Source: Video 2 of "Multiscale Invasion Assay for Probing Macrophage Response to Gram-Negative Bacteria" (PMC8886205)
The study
The authors label the cell wall of Gram-negative bacteria by click chemistry and put the bacteria with human macrophages in 2D culture and in 3D hydrogels.

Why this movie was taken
It is the live 2D part. THP-1 human monocytes were turned into macrophages with PMA for 3 days in chamber slides and stained with Cell Mask Orange (apparently the yellow channel). E. coli ΔMurQ-KU, fed an azide-bearing cell wall sugar (AzNAM), were labelled before imaging with a DBCO dye by copper-free click chemistry and added to the cells (apparently red; 637 nm excitation in the methods, although the dye is named DBCO-488 elsewhere). Spinning disk confocal, 63x oil, 3D volumes shown as one panel. The printed clock runs from 0 to about 19 min over 20 frames, about 1 min apart (the methods say every 1 min for 2 min). Scale bar 5 µm.

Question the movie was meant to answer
How do the bacteria and the macrophages behave towards each other over time, and where are the bacteria relative to the cells?

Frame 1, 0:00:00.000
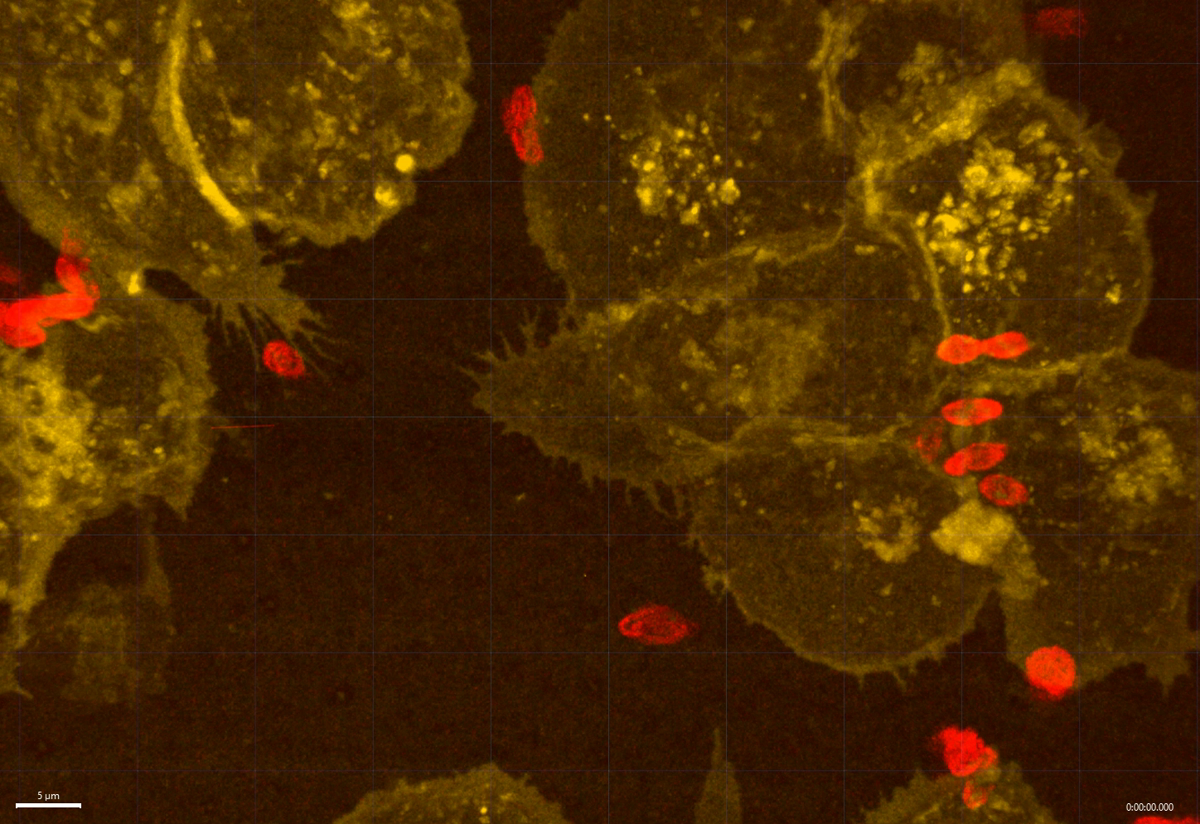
These are THP-1 macrophages, made adherent and phagocytic with PMA, meeting E. coli. Macrophages normally probe with actin-based filopodia and lamellipodia, bind bacterial surface molecules through receptors, then wrap membrane around the prey to form a phagosome that matures by fusing with endosomes and lysosomes. CellMask marks the plasma membrane and any membrane the cells have internalized. The DBCO dye marks AzNAM built into peptidoglycan, so it follows pre-labelled bacterial wall, whether or not the bacterium is alive. The experiment asks whether contact leads to capture and uptake.

At clock zero the macrophages are well spread and pressed together, with fringed free edges and clusters of bright vesicles, probably endosomes and lysosomes, in several cells. Several bacteria show a bright outline with a dimmer interior, as expected for wall labelling. Many are already at macrophage surfaces: one lies among the filopodia of a protrusion, another against a cell flank, and a group overlies the junction between neighbouring macrophages. One remains free in the gap. Some bacteria look wide or round, perhaps because their walls are altered, or because they are clumped or seen end-on. Contact has therefore begun, but in this 3D view overlap alone cannot separate bacteria lying on a cell from those inside it.

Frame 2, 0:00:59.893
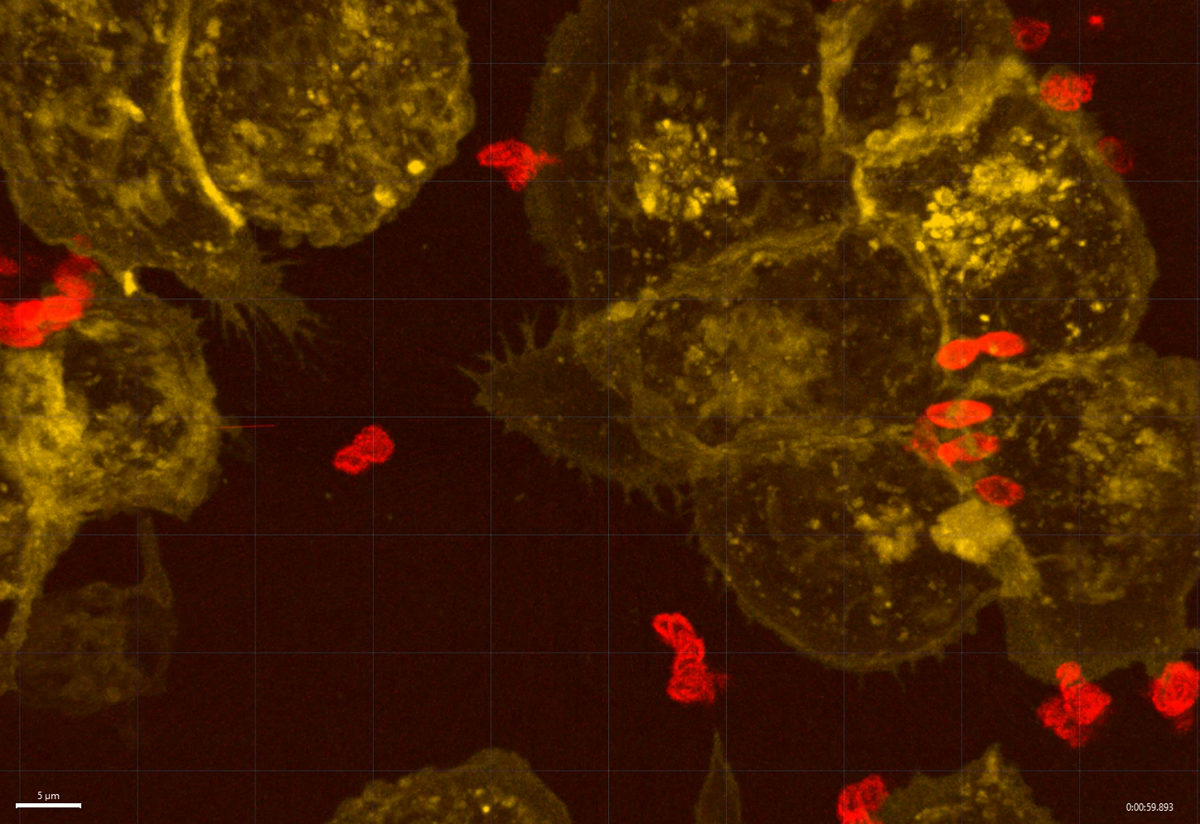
The bacteria now separate into a held group and a mobile group. At the macrophage junction, the same bacteria keep their order and shift by no more than about 1 µm, with smooth single outlines. They are therefore restrained, whether by surface adhesion, wedging between cells or enclosure that has already happened. The bacterium among the filopodia has left, although the filopodia remain, so that contact was not firm capture. It may be the one now in the gap about 9 µm away, but one-minute sampling cannot prove identity. The bacterium on the cell flank has turned and shifted, suggesting a loose attachment.

Mobile bacteria look like tangled, stacked outlines, probably because they moved while the volume was being scanned. This makes motion a likelier explanation than altered walls for many of the odd shapes noted earlier.

The macrophages' internal vesicles rearrange, consistent with ongoing membrane traffic, but their margins barely advance and no phagocytic cup is evident.

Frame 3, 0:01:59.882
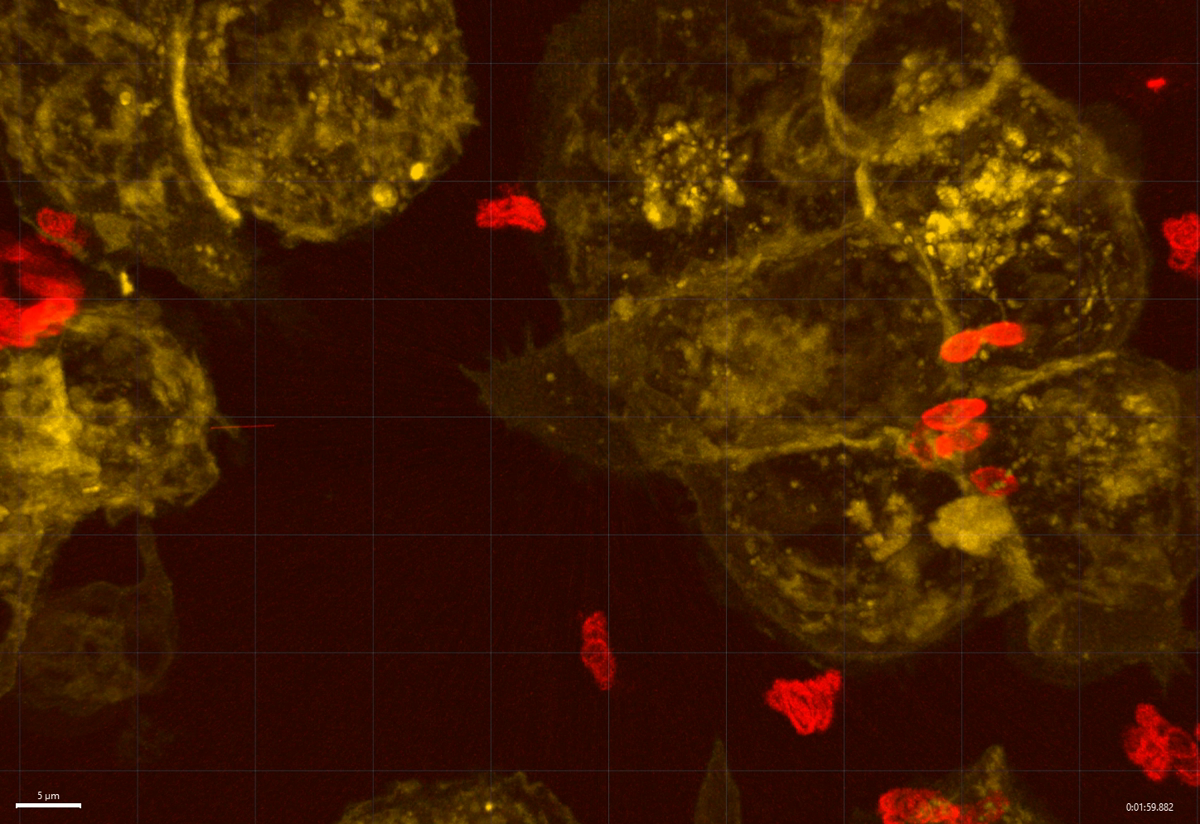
The contrast between held and mobile bacteria holds for a second minute. At the macrophage junction, the E. coli keep their order and clean outlines; the middle ones tilt and draw closer together, while the lowest shifts less than 1 µm in the same direction as the membrane-rich mass beside it. The group is probably being carried by the macrophages' own small movements, which fits firm adhesion, wedging or enclosure. No closed CellMask rim is seen, but the CellMask signal over the end-to-end pair is now about 1.4 times that of the cytoplasm beside it and ends sharply at the bacterial outline, whereas free bacteria carry almost none. A sheet of macrophage membrane may therefore already cover the pair, although complete uptake is unproven.

Elsewhere, contact remains brief. The bacteria along the outer margin of the upper macrophage and those touching the lower lobe have gone from those sites. The one at the cell flank now lies about 4 µm further along it, if it is the same bacterium, still showing stacked outlines of motion.

Filopodia and thin margins fade on several macrophages at once, while internal vesicles appear sharper. That suggests the imaged volume drifted upward rather than a coordinated retraction.

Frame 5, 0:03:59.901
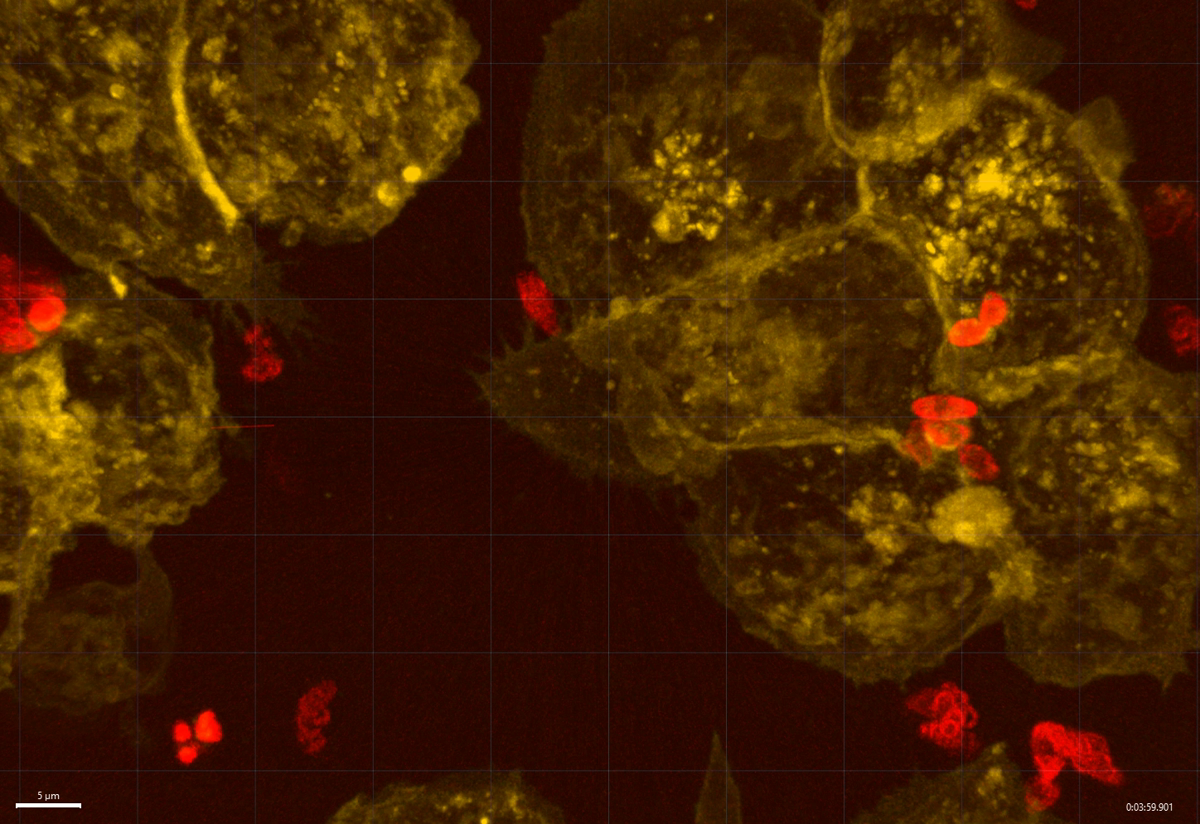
The E. coli held at the macrophage junction are being repositioned but not released, and macrophage membrane now gathers against one of them. The end-to-end pair stays within about 1 µm for a minute, then its outer member swings upward by about 2 µm while the other end barely moves, as if tethered or confined there. Below it, the lowest bacterium closes by roughly 2 µm on its neighbours. That exceeds the movement of the membrane-rich mass beside it, so simple carriage with that mass, as I suggested, is not enough; local pulling by macrophage membrane or the bacteria's own motion could contribute. A bright CellMask band follows the lower edge of the middle bacterium in both minutes, as a fold or partial cup would, but it does not close into a full rim, so uptake is still unproven.

What is probably the same flank bacterium travels another 7 µm along the macrophage to the notch beside the protrusion, where its outline is cleaner, perhaps because it is slowing. Another overlies the right-hand macrophage only briefly, showing that overlap need not mean capture.

Filopodia and thin margins reappear on several cells together, which supports focal drift rather than earlier retraction.

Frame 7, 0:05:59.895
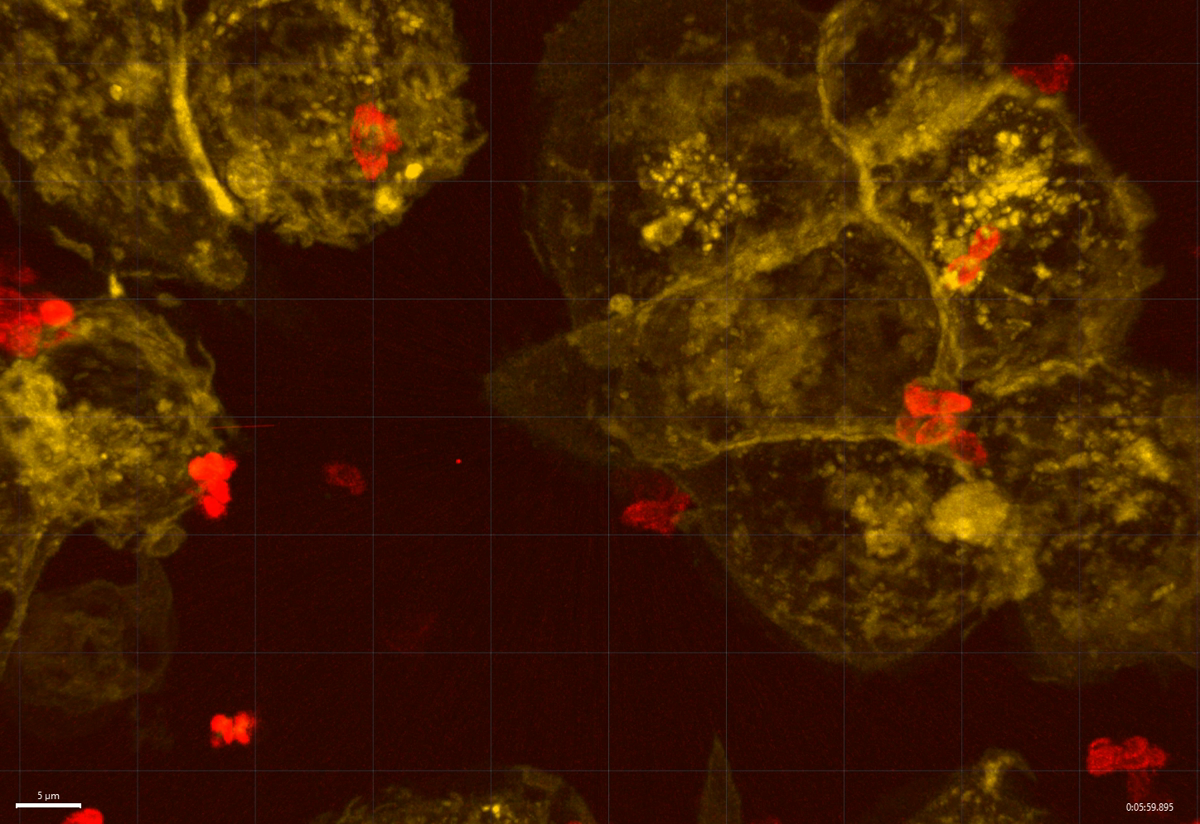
The clearest candidate for uptake is now the end-to-end E. coli pair, which leaves the macrophage junction and moves about 5 µm toward the vesicle cluster of the upper right-hand macrophage. It covers nearly 4 µm in the first minute, then slows, with its inner end beside bright vesicles. Both bacteria move together, so the fixed tether I suggested earlier did not last. Its wall signal also falls by about a fifth as it enters, so the dye is being lost, covered or moved in depth. This path would fit inward carriage in a phagosome along microtubules, but actin flow on the upper surface or bacterial motion could also produce it: bead phagosomes in other macrophages average 1.9 to 2.5 µm per minute, close to the speed of retrograde actin flow (PMC5719076). No closed CellMask rim settles the matter.

The remaining junction group packs closer and shifts about 1 µm away from the nearly still membrane mass, further evidence that the mass is not simply carrying it.

Encounters elsewhere look brief or new: the notch bacterium has left, while others now overlie the upper left macrophage and touch the one below it. Filopodia fade on several cells again, probably through focal drift.

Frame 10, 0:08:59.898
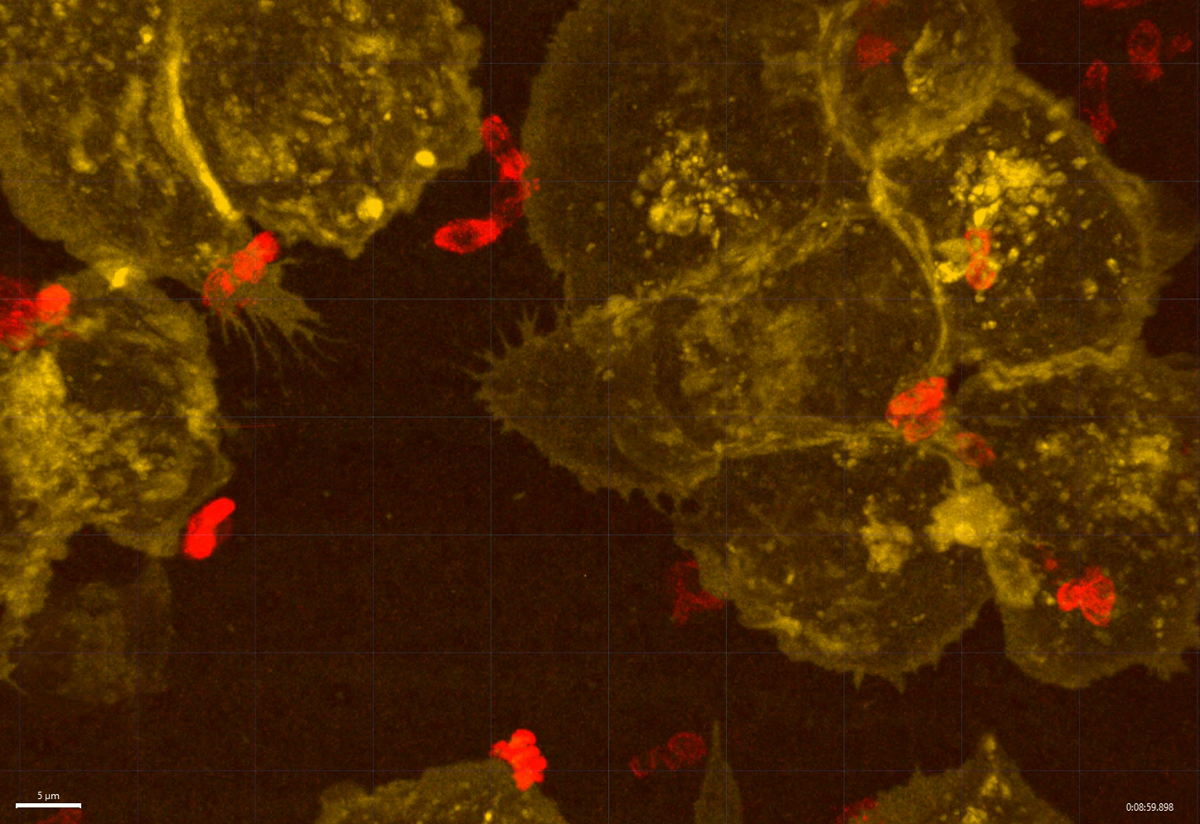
The E. coli pair that reached the vesicle cluster of the upper right-hand macrophage now stays there for three minutes. It rotates upright within about 1 µm, beside a bright membrane-rich body, and its wall signal keeps falling, more than that of bacteria held at the flank of the lower left macrophage. Fast movement in, then arrest among probable endosomes and lysosomes, is what a phagosome delivered along microtubules would do, so uptake is now more likely. Firm adhesion on the upper surface remains possible, because no closed CellMask rim encloses the pair.

The upper bacteria left at the junction round up into a compact cluster and shift about 1 µm into the outline of the central macrophage, while the lowest stays. In the second minute a CellMask patch matches the cluster's outline and drops away just outside it, so membrane probably covers the cluster. A narrow gap shows between the neighbouring macrophages beside it, wider or narrower as the focus changes.

Other contacts differ in firmness. Bacteria stay wedged between the left-hand macrophages, and those on the lower cell's flank slide about 3 µm without leaving, ending with a cleaner outline. One end of a linked chain overlies the upper macrophage's margin and swings off within a minute.

Filopodia and thin margins reappear on many cells in the same minute, again favouring focal drift, so bacteria over the filopodial fan cannot be said to have triggered it.

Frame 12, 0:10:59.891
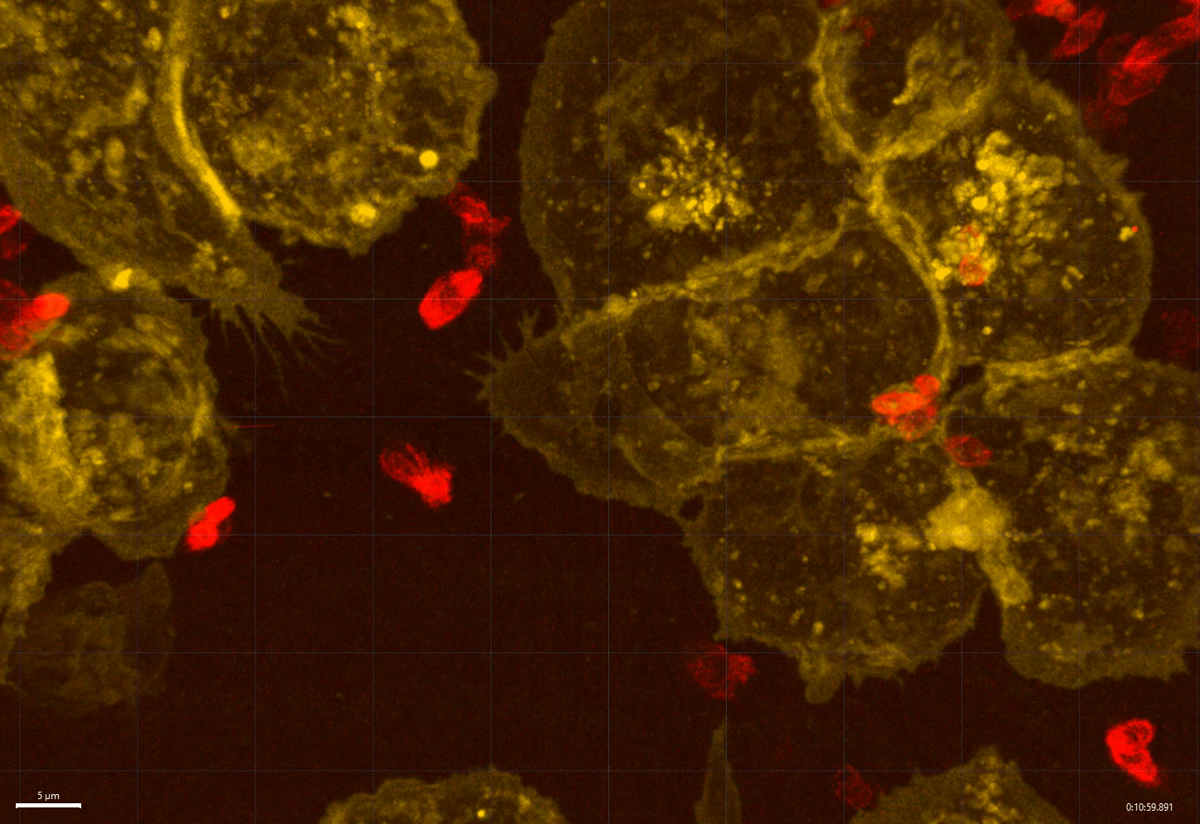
The E. coli sort further into those the macrophages hold and those that only visit. The pair in the vesicle cluster of the upper right-hand macrophage shifts only about 0.5 µm in two minutes. Its wall signal continues a decline under way since it left the junction, and by the second minute is interrupted by CellMask-bright vesicles. Bacteria on the flank of the lower left macrophage fade much less, so bleaching alone is not enough. Bacteria sinking among endosomes and lysosomes would look like this, so uptake gains some support; overlying vesicles or depth could mask the dye, so the decline does not show wall digestion.

The flank bacteria have stopped sliding, and the junction group turns without dispersing, its upper members creeping another 1 µm into the central macrophage's outline; both look restrained.

Elsewhere contact fails to become capture. The bacteria over the filopodial fan are gone within a minute, probably drifting or swimming about 10 µm per minute into the gap, while the fan persists. Those overlying the lower right macrophage reach its edge, then open medium. A chain near the upper left macrophage moves about 5 µm as a unit, suggesting linked cells, with one end staying near that macrophage's margin.

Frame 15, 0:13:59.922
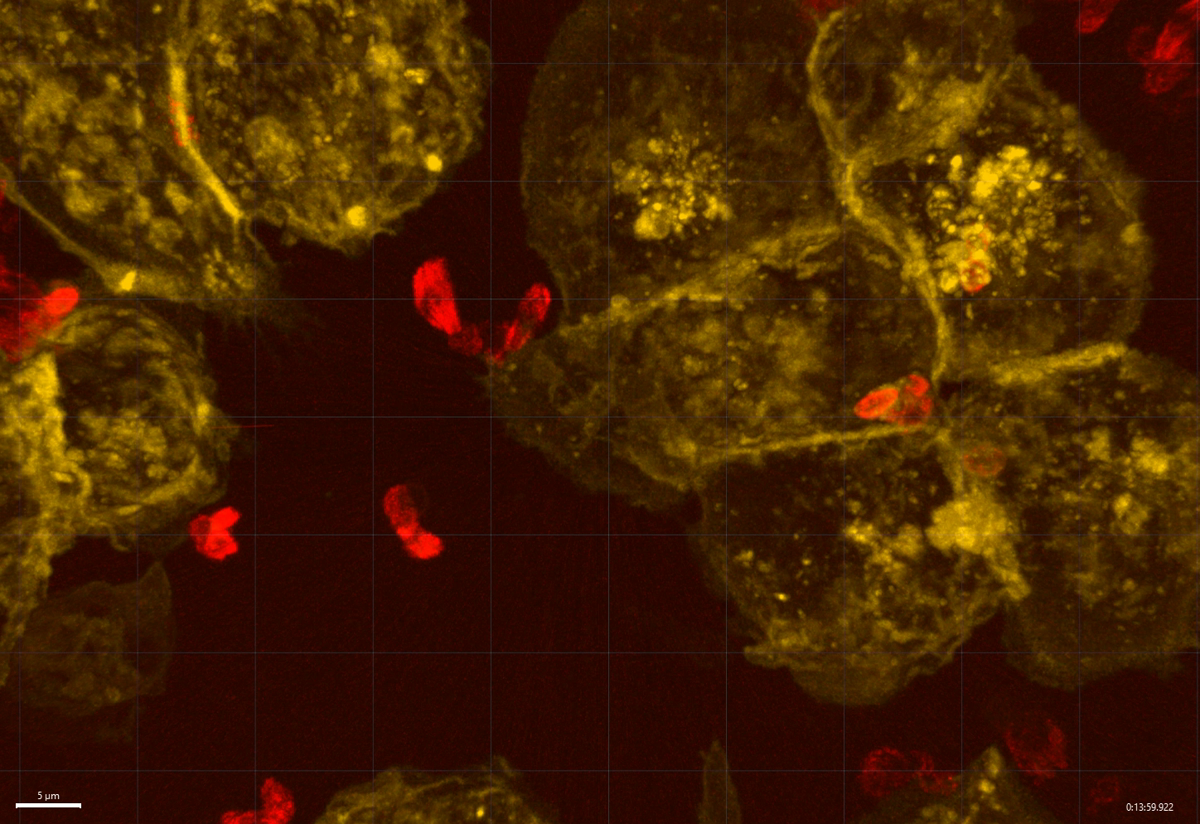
The macrophages keep their likeliest catch: the E. coli pair stays within about 0.5 µm among the vesicles of the upper right-hand macrophage for three more minutes. The vesicles rearrange and spread around it, and by the last two minutes an incomplete, curved CellMask line follows the edge of its inner bacterium. Its wall signal falls a little further without disappearing. This strengthens the case for a phagosome among endosomes and lysosomes, although crowded vesicles could mimic a partial rim and nothing shows wall digestion.

The chain was not captured by the upper left macrophage: it leaves that margin and swings across the gap to the opposite macrophage within a minute, then folds into a V touching the lobe below. Its members stay linked, probably through incomplete separation or sticky surfaces.

Arrest alone does not prove a macrophage's grip, because a pair in open space also pivots nearly in place for two minutes, probably stuck to the glass. The flank bacteria could be held similarly.

The leading upper junction bacterium slides 1 to 2 µm further into the central macrophage's outline. The lowest dims by about a third as filopodia fade. Focal drift alone does not explain that, because it was brighter when the volume had previously drifted the same way; overlying membrane or a change in its own depth is possible.

